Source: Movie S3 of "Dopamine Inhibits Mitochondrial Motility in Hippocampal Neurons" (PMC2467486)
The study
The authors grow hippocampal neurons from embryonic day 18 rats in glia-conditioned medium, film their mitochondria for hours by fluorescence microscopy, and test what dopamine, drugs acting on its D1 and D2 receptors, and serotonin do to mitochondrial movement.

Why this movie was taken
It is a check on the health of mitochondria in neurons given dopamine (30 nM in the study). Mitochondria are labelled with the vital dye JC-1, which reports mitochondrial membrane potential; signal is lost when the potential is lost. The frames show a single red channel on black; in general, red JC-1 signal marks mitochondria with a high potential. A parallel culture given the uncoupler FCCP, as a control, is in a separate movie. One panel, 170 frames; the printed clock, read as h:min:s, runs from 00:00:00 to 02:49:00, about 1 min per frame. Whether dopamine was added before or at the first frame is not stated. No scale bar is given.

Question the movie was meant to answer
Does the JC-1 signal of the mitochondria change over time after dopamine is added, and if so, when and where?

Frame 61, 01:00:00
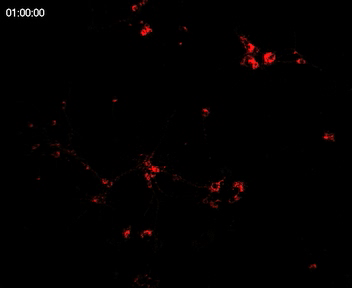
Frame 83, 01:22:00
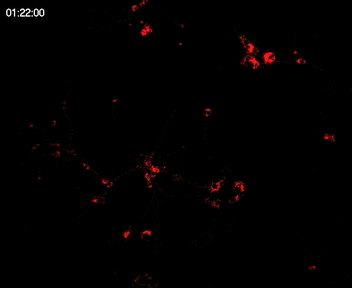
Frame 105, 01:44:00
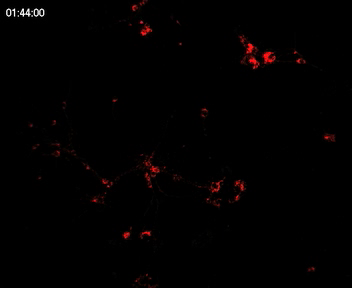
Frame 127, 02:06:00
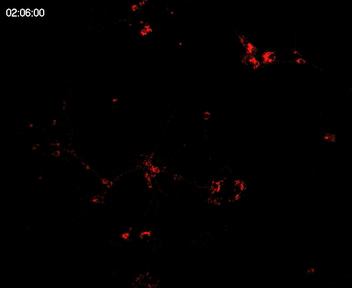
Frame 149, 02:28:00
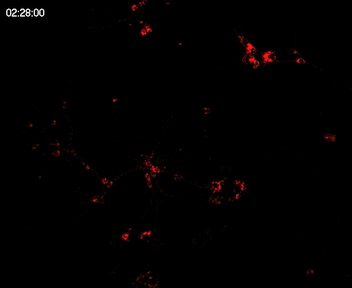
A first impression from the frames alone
A lone polarized spot appears to run, creep back and run again along one line, too slowly for typical fast mitochondrial transport; it may mark a neurite tip. Seen: the spot is nearly still until about 00:57, steps toward the central neuron until about 01:12, then seems to drift slowly back close to its starting place by about 02:06. The earlier notes treated this interval as a pause. From about 02:15 to 02:34 it makes its longest approach, then almost stops. A nearby faint spot under the round cell's process stays in place throughout, so field drift does not explain the movement. A faint beaded line between the spot and the neuron is visible around frames 121-136, and no line is clear beyond the spot. Established: motor-driven mitochondria usually run much faster between pauses. Inference: the spot could be one mitochondrion with opposing motors and long docking, or a mitochondrion trapped in the tip of a thin process that retracts, recovers and retracts again. The return is small, so its reality needs measurement.

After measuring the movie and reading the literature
One mitochondrial spot shuttles slowly along one line
In one movie, one faint mitochondrial spot really moves toward a neuron, slips a little under halfway back and then moves in again along one line, but the recording cannot show whether it is carried inside a nerve fibre or sits at the tip of one that is shrinking.

What cannot be settled comes first: this movie has no membrane label, no scale and one frame per minute, so neither the carrier nor the motor of this spot can be tested. The finding concerns one spot in one movie.

The first reader saw a small JC-1 spot approach the central neuron, creep back and approach again. Tracking supports this with corrections. The spot keeps to one line, with 0.2 px of sideways scatter. It moves 5.4 px toward the neuron, mostly in frames 59-67, returns slowly by 2.4 px by about frame 128, then advances about 11 px in frames 134-157 and nearly stops. The return is about 44% of the run, not nearly all. An earlier outward slip, at frames 37-48, was missed. Among seven isolated spots only this one had a long back-and-forth path.

Field drift does not explain the return: five near-stationary spots shifted by 0.43 px or less on this axis. Two other isolated spots moved more, but each as a slow mover of its own. Compression does not explain it either, since keyframe-only positions give the same reversal.

Three faint beads lie between the spot and the neuron in frames 122-140, so a thin process is likely. The first bead was not pushed ahead as the spot approached. That speaks against the whole process sliding, but fits both cargo moving along a fibre and a tip drawing back over a fixed shaft.

The tip idea rested on slowness and on seeing no line beyond the spot. Both are weak. Single mitochondria make slow one-way runs in the paper's axon movies, one in S1 and one in S2, plus one creeper. By inferred scales the speeds overlap. I could not show that any of these runs and returns as this spot does: an automatic count failed its own control, because the printed clock passed the rule. The codec also removes dim signal and leaves trails behind movers.

I favour a mitochondrion moving intermittently inside a neurite (about 50%) over a moving tip (about 25%). Retraction carrying docked mitochondria is known, at tens of micrometres per hour.

The source paper uses this movie only to state stable membrane potential and does not mention the spot. It does describe oscillatory and directional mitochondria. It also reports that movement had virtually stopped within 45 min of dopamine, which sits awkwardly with transport here. But this is one object in an unidentified process, at unknown scale and with dopamine timing unstated, so it does not contradict that result. Reversal after long pauses is known for single mitochondria. The movement is real and of a familiar kind.

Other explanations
1. Mitochondrion lodged at the tip of a thin neurite that retracts, partly recovers and retracts again: about 25%. For: no clear signal beyond the spot; speeds also fit neurite retraction (mean -6 µm/h in chick sensory and -30 µm/h in Aplysia neurites; docked mitochondria carried back in chick axons after nocodazole). The stationary bead fits a tip drawing back over a fixed shaft as well as it fits transport. Against: no tip is seen. Weak signal left beyond the spot in frames 153-165 (5.4 counts) could mean that the process continues, but a similar trail in frames 66-72 vanished at keyframe 73 and this one at 169, so it is probably codec residue.
2. Bulk stretching or sliding of the whole process: about 10%. For: S1 and S2 mitochondria also wander together slowly. Against: the first bead did not move with the spot (1 bead), though block holding could fake that.
3. A moving cell fragment or small cell: about 10%. For: a larger isolated spot at (201,39) travels more than 40 px, up to 0.64 px/min, so slow movers of another kind exist in this field. Against: that path is mostly one-way; this one reverses on a beaded line.
4. Stage drift, focus or compression: about 2%. Against: five reference spots and keyframe-only positions.

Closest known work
Nearest: PMC2467486 (source, opened): same cultures, oscillatory and directional mitochondria, pauses and creeping in Fig 6; differs in being EYFP axon imaging, with this spot unreported. What is left as new is one JC-1 example of slow run, partial return and run.
PMC6579510 (opened): zebrafish axonal mitochondria switch between fast, slow and stationary states; pauses over 20 s were linked to slow states (98% of 97) and often a change of direction (56%). Slow states are 0.36-0.42 µm/s and sub-second, far faster than the net movement here.
PMC5544698 (opened): docked mitochondria carried with growing axons and back in nocodazole-induced retraction, tens of µm/h; matches the rival's speed; other cell types, visible growth cone.
PMC4865487 (opened): mouse hippocampal axonal mitochondria, average 0.55-0.61 µm/s, with reversals and stops; faster.
PMC3705140 (opened): growth cone collapse and retraction up to 9.6 µm/min in a cell line; no mitochondria.
Searches gave no paper on a JC-1 spot marking a repeatedly retracting tip.

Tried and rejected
Drift or local distortion: rejected with five near-stationary reference spots and regional registration; two other isolated spots did move in the same window but as independent movers. Regions with moving or deforming cells were not used; one bottom-pair registration jumped by 21 px. Codec stepping: keyframe-only positions keep the reversal. Neurite beyond the spot: inconclusive. Automatic run-and-return count: the rule finds the spot (5.7 px out, 2.5 back), and gave 7 of 10, 8 of 13 and 3 of 9 kept tracks in S1, S2 and S11, but it also flagged the fixed clock digits near row 16, because subtracting axon sway makes fixed objects seem to move; discarded. FCCP movie as a negative control: too short and fading; one 11 px displacement included a 5 px tracker jump. True speed: no scale.

